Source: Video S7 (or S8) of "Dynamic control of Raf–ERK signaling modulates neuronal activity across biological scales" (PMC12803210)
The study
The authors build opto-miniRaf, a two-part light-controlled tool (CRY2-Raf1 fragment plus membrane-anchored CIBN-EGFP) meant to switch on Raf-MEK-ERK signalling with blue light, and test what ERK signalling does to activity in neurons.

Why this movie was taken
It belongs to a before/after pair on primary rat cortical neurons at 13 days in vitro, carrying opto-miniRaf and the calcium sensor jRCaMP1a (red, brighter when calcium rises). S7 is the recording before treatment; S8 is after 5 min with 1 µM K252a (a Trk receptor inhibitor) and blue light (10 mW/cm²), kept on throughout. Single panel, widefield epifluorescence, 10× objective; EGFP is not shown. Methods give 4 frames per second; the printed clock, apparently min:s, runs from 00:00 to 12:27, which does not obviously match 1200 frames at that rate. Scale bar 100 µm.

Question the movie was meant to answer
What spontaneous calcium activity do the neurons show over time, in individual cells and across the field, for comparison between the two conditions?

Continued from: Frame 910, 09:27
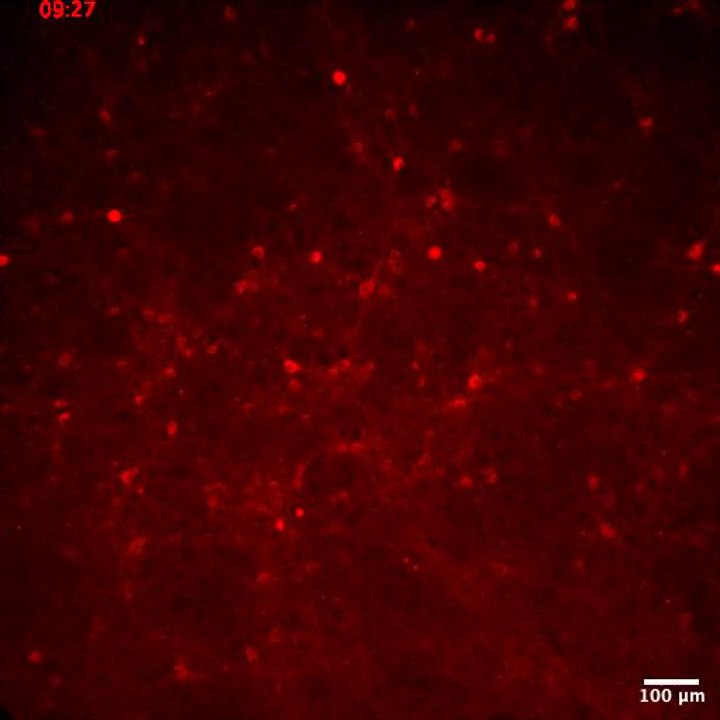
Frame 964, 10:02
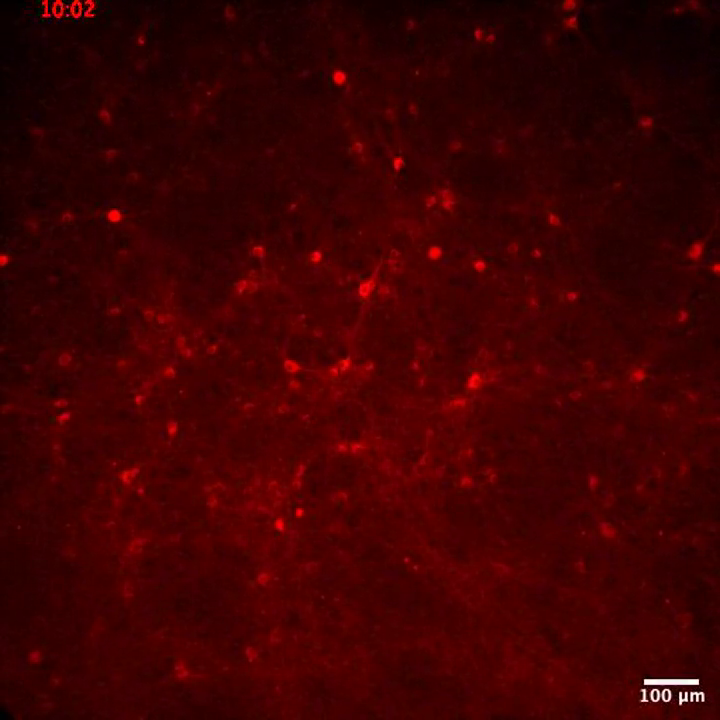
The network produces a weak collective calcium rise and then goes quiet, after which a small group of central neurons fires. The left soma of the touching pair lights alone at 09:32. At 09:45 neurites and about a third of the sampled cells brighten together, including the elongated cell and strong responder right of centre; a smaller echo follows at 09:51, and calcium is low again by 09:54.

At 09:59 the central neuron with the long process brightens sharply in its soma and along its processes, together with the right soma of the pair and the round soma, while the elongated cell and strong responder scarcely change. The mesh rises only briefly, and by 10:02 it is low although the central neuron is still bright, so this cell sustains its firing or clears calcium slowly. Some small somata near the lower end of its process brighten too, perhaps through a synaptic connection or shared input, though this view shows neither contact nor firing order.

The neighbours right of centre thus separate again: the elongated cell gains at 09:45 and the round soma at 09:57 to 10:02. Distinct inputs or excitability probably explain this. The compact round cells remain steady.

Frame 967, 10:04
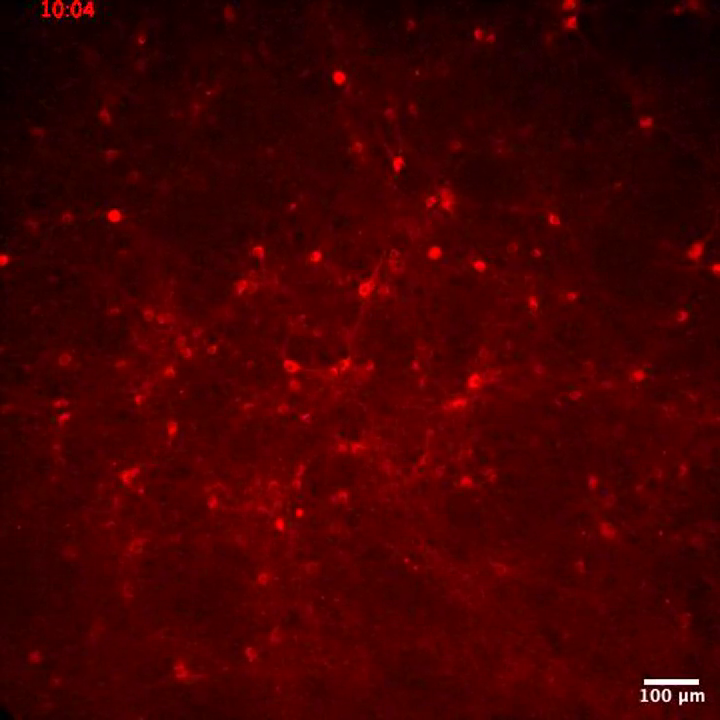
The network begins another collective calcium rise: within about 2 s on the printed clock, neurites brighten by about 10% through the centre and lower left along with roughly half of the sampled cells, the largest rise since 07:11. A soma right of centre goes from faint to bright, and the elongated cell regains signal while its round neighbour, already bright at 10:02, does not gain. The touching pair below centre barely responds, so recurrent excitation probably reaches these cells unequally, and this frame may precede the peak of some cells.

The central neuron with the long process again does not gain; it dims slightly and its nucleus looks darker, as calcium clears or adaptation limits its firing. It began firing about 5 s before this burst, as it did before those at 07:11 and 08:29, so it could be an early-firing cell that helps ignite bursts. But equally strong firing at 09:01 was followed by no comparable burst for many seconds, so it may simply be active between them. The compact round cells remain steady.

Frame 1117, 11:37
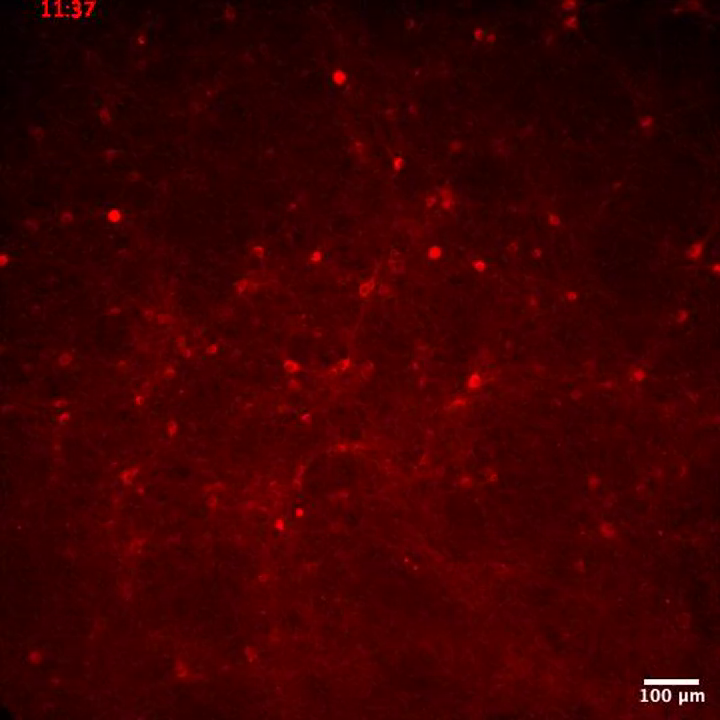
The network clears the 10:04 burst and passes through several small collective rises before returning to a low state. These come at about 10:45, 10:50, 10:56 and 11:06, each raising the neurites only about 5 to 6% and brightening about a fifth of the sampled cells. They are separate events, much weaker than the early bursts. Weaker excitation, stronger inhibition or adaptation, or loss of indicator signal could all reduce them.

Small groups and single cells fire in between. The central neuron with the long process brightens at 10:19, at 11:05 with the right soma of the touching pair, and at 11:20. The 11:05 event comes about a second before the 11:06 rise, in which the elongated cell and strong responder right of centre light up, whereas the 10:19 and 11:20 events lead to no burst. The neuron below the midline that often fires alone does so at 10:10, 10:35 and 11:24, each time brightening quickly and fading over several seconds.

The neighbours right of centre again divide the cycle: the elongated cell follows the collective rises, whereas the round soma outshines it between them, as at 11:22 and 11:37. Having recurred, this looks more like different input or excitability than chance. The compact round cells remain steady.

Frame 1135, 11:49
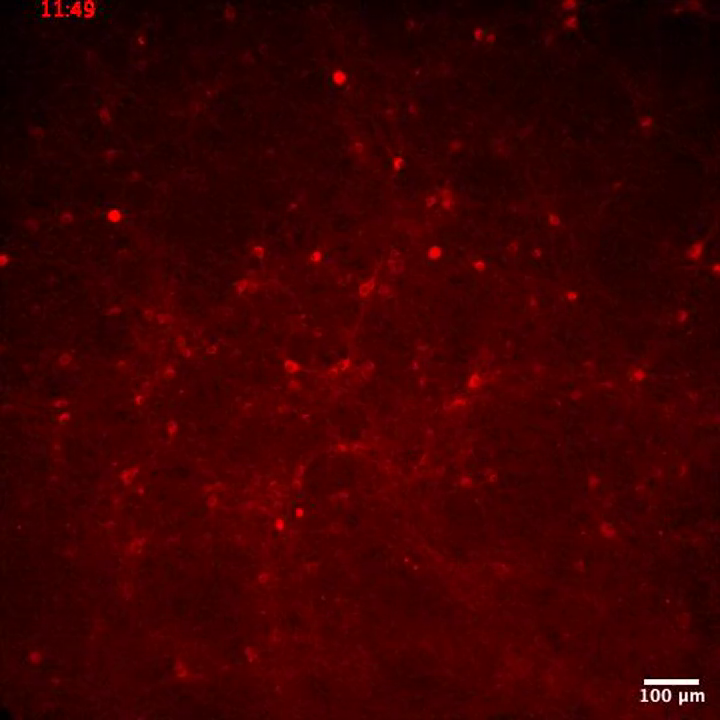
The network stays in its low-calcium state for these 12 s, with no collective burst caught. Views 1 to 3 s apart make a missed large burst less likely than in the sparser stretches. At most, a few neurites and somata through the centre gain slightly around 11:40 to 11:42, including the arched process below centre, then settle by 11:49. That could be weak synaptic input that failed to recruit the network.

Individual cells mostly unload calcium. A small soma below centre, distinct at 11:37, has faded by 11:40, probably after a brief isolated firing episode. The round soma right of centre dims more gradually to 11:49, while its elongated neighbour changes little. A decline over several seconds suggests tapering firing or slow clearance in the round cell. The central neuron with the long process shows no strong new transient, so it does not fire in every quiet interval. The compact round cells remain steady.

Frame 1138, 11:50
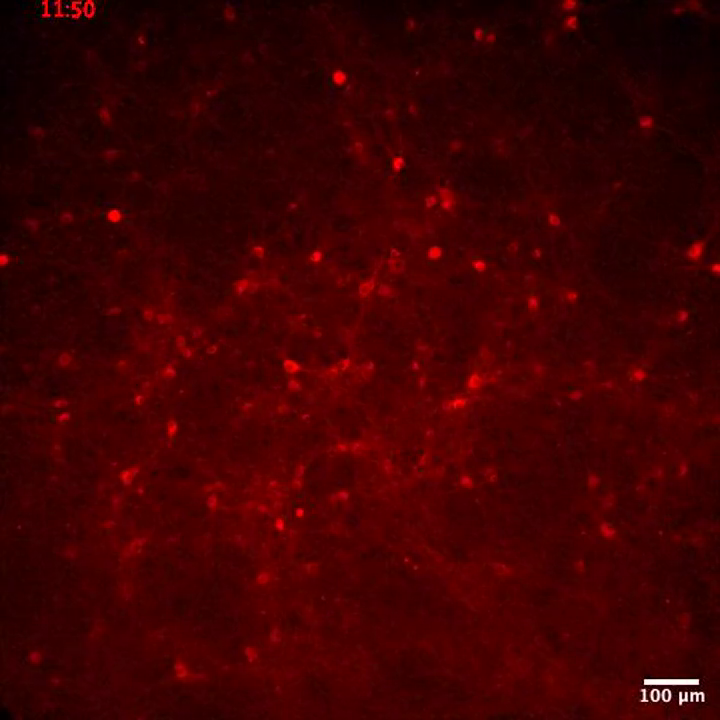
The network ends its quiet spell with a moderate collective calcium rise: within about 1 s on the printed clock, neurites through the centre and lower left brighten slightly together with a scattered set of somata. Recurrent excitation probably recruits them, and the frame may precede the peak.

Recruitment is selective. A soma right of centre goes from faint to bright, possibly the same strong responder noted at 07:54 and 10:04, while a small nearby soma dims slightly. The elongated cell regains signal as its round neighbour barely gains, repeating their split and supporting different synaptic drive or excitability.

The central neuron with the long process dims slightly and its nucleus looks darker. It showed no strong transient in the closely sampled seconds before this rise, so its firing is probably not required to ignite a collective event, which weakens the igniter idea raised at 10:04. The compact round cells remain steady.

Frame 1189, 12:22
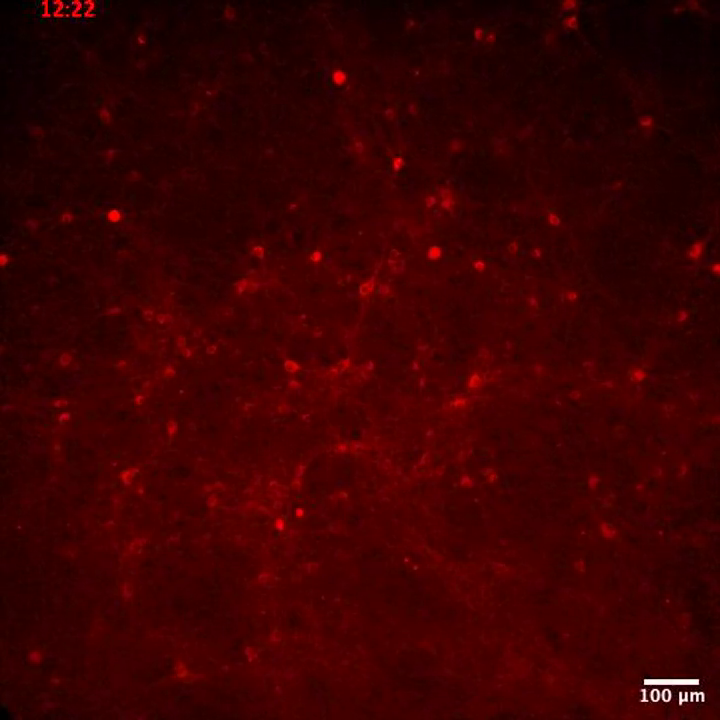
The network clears the modest 11:50 calcium rise and, over the next 30 s, shows no collective rise as strong. Neurites and most somata have dimmed by 11:56 and are low at 12:01, and the mesh then changes by no more than about 3% through 12:22.

Small groups take turns instead. At 12:04 the central neuron with the long process brightens together with the right soma of the touching pair in a quiet field, and it is back to a dark-nucleus ring by 12:09 to 12:12. From 12:10 to 12:12 the left soma of the pair brightens with a few other cells. At 12:17 the strong responder right of centre lights up, with a soma left of and above centre and the elongated cell, and by 12:22 all have faded. The cells therefore keep to the groupings seen before: the central neuron with the right soma of the pair, the strong responder with the elongated cell. Each group probably shares input that here fails to recruit the whole network. The strong responder seems easily recruited, perhaps through high excitability, rather than needing a full burst. The compact round cells remain nearly steady.

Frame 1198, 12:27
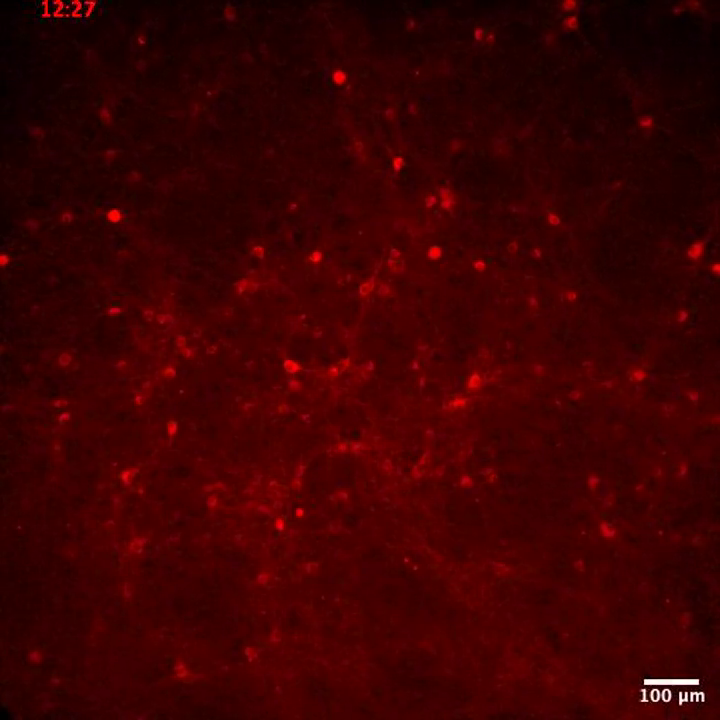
The network fires one more moderate collective calcium event before the recording ends. Neurites and about a fifth of the sampled cells brighten by 12:24 to 12:25, and the mesh fades through 12:26 to 12:27, with no resolved wavefront. Several somata stay bright as the mesh falls, including one just left of centre and the round soma right of centre, while a small elongated cell at left becomes distinct only late. This fits faster calcium clearance in thin processes, with later recruitment or longer firing in some cells.

The elongated cell right of centre joins at 12:24 and its round neighbour by 12:25, so their split is a tendency rather than a rule. The strong responder, which fired at 12:17, barely joins, perhaps because it is still adapted. The central neuron with the long process gains little, still with a dark nucleus, again suggesting weak recruitment. The compact round cells change little.

The culture thus remains able to burst after 12 min, but this rise of about 5% in the neurites is less than half the size of the first minutes' bursts. The recording alone cannot say whether treatment, run-down or indicator loss is responsible.

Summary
These cultured cortical neurons form a coupled network. Recurrent excitation probably recruits many cells at once, spikes and synaptic receptors admit calcium, and pumps and exchangers then clear it. jRCaMP1a shows the result as field-wide rises and falls.

The network bursts throughout. Followed about every 1.25 s on the printed clock, the neurites show roughly 70 rises of 3% or more, about half of them 6% or more. The strongest, at 00:52, 01:24, 02:02 and 04:22, raise neurites 13 to 14% and brighten about three quarters of the sampled cells; others of 11 to 12% include 02:51, 05:51, 06:06 and 07:11. Neurites in every part of the field rise in the same step, so no wavefront is resolved. Bursts weaken with time: rises of 6% or more number 20, 10 and 6 in successive thirds, and the ten largest average 12%, then 10%, then 7%.

Between bursts, single neurons or small groups fire. Some somata follow nearly every burst, while the central neuron with the long process fires mostly outside them in the second half. Resting brightness also falls about 15%, probably mostly by bleaching.

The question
The movie answers what activity occurs: frequent collective bursts mixed with cell-specific firing, lasting the whole recording but weakening. Collective activity is clearest at 00:51 to 00:52, 02:01 to 02:02 and 04:22; individual activity at 05:46, 08:25, 09:59 and 12:04.

File order makes this probably S8 (K252a plus blue light), and the seventh file, showing the same field, its baseline. Compared with that baseline, this recording starts busier (neurites are more than 3% above resting level for 44% of the first third, against 22%) but loses its large bursts, whereas the baseline's stay at about 11%. K252a without light, in another field, also declines, so the fall cannot be assigned to light; an untreated recording weakened late too. One field per condition, the display scaling and the absence of an ERK reporter prevent any conclusion about ERK. jRCaMP1a does not photoswitch in blue light but can bleach (PMC4846379).

Rates depend on the clock: at 4 frames per second all intervals would be 2.5 times shorter.

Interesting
The cells appear to belong to partly different ensembles. The elongated cell right of centre starts with bursts in 26 of 28 transients, its round neighbour in only 9 of 26. The central neuron gains about a quarter of its range at bursts in the first half and almost nothing in the second, yet it fires repeatedly with the right soma of the touching pair and several other cells (03:20, 04:17, 08:25, 09:01, 09:59, 12:04). Co-firing beyond chance is well supported, though most members also join bursts; shared input, mutual synapses or an inhibitory identity are guesses. The central neuron's events are followed by bursts no more often than chance, so it is probably not an igniter. Paired recordings, stimulation of the central neuron and GAD67 staining would test this.

Neurites peak and fade before somata (01:24 to 01:25, 07:54 to 07:55), although most somata begin to rise in the same step. Faster clearance in thin processes or longer somatic firing could explain it. Confidence is moderate, because the mesh is out of focus. Faster confocal imaging of sparsely labelled neurons, with and without NMDA receptor block, would separate these.

Compact round cells stay bright throughout, but their cores sit at or near the display ceiling, so they cannot serve as a control for bleaching or lamp flicker. They may be silent, calcium-overloaded or dying, or simply clipped. Lower exposure, KCl depolarisation and a viability dye would distinguish these.

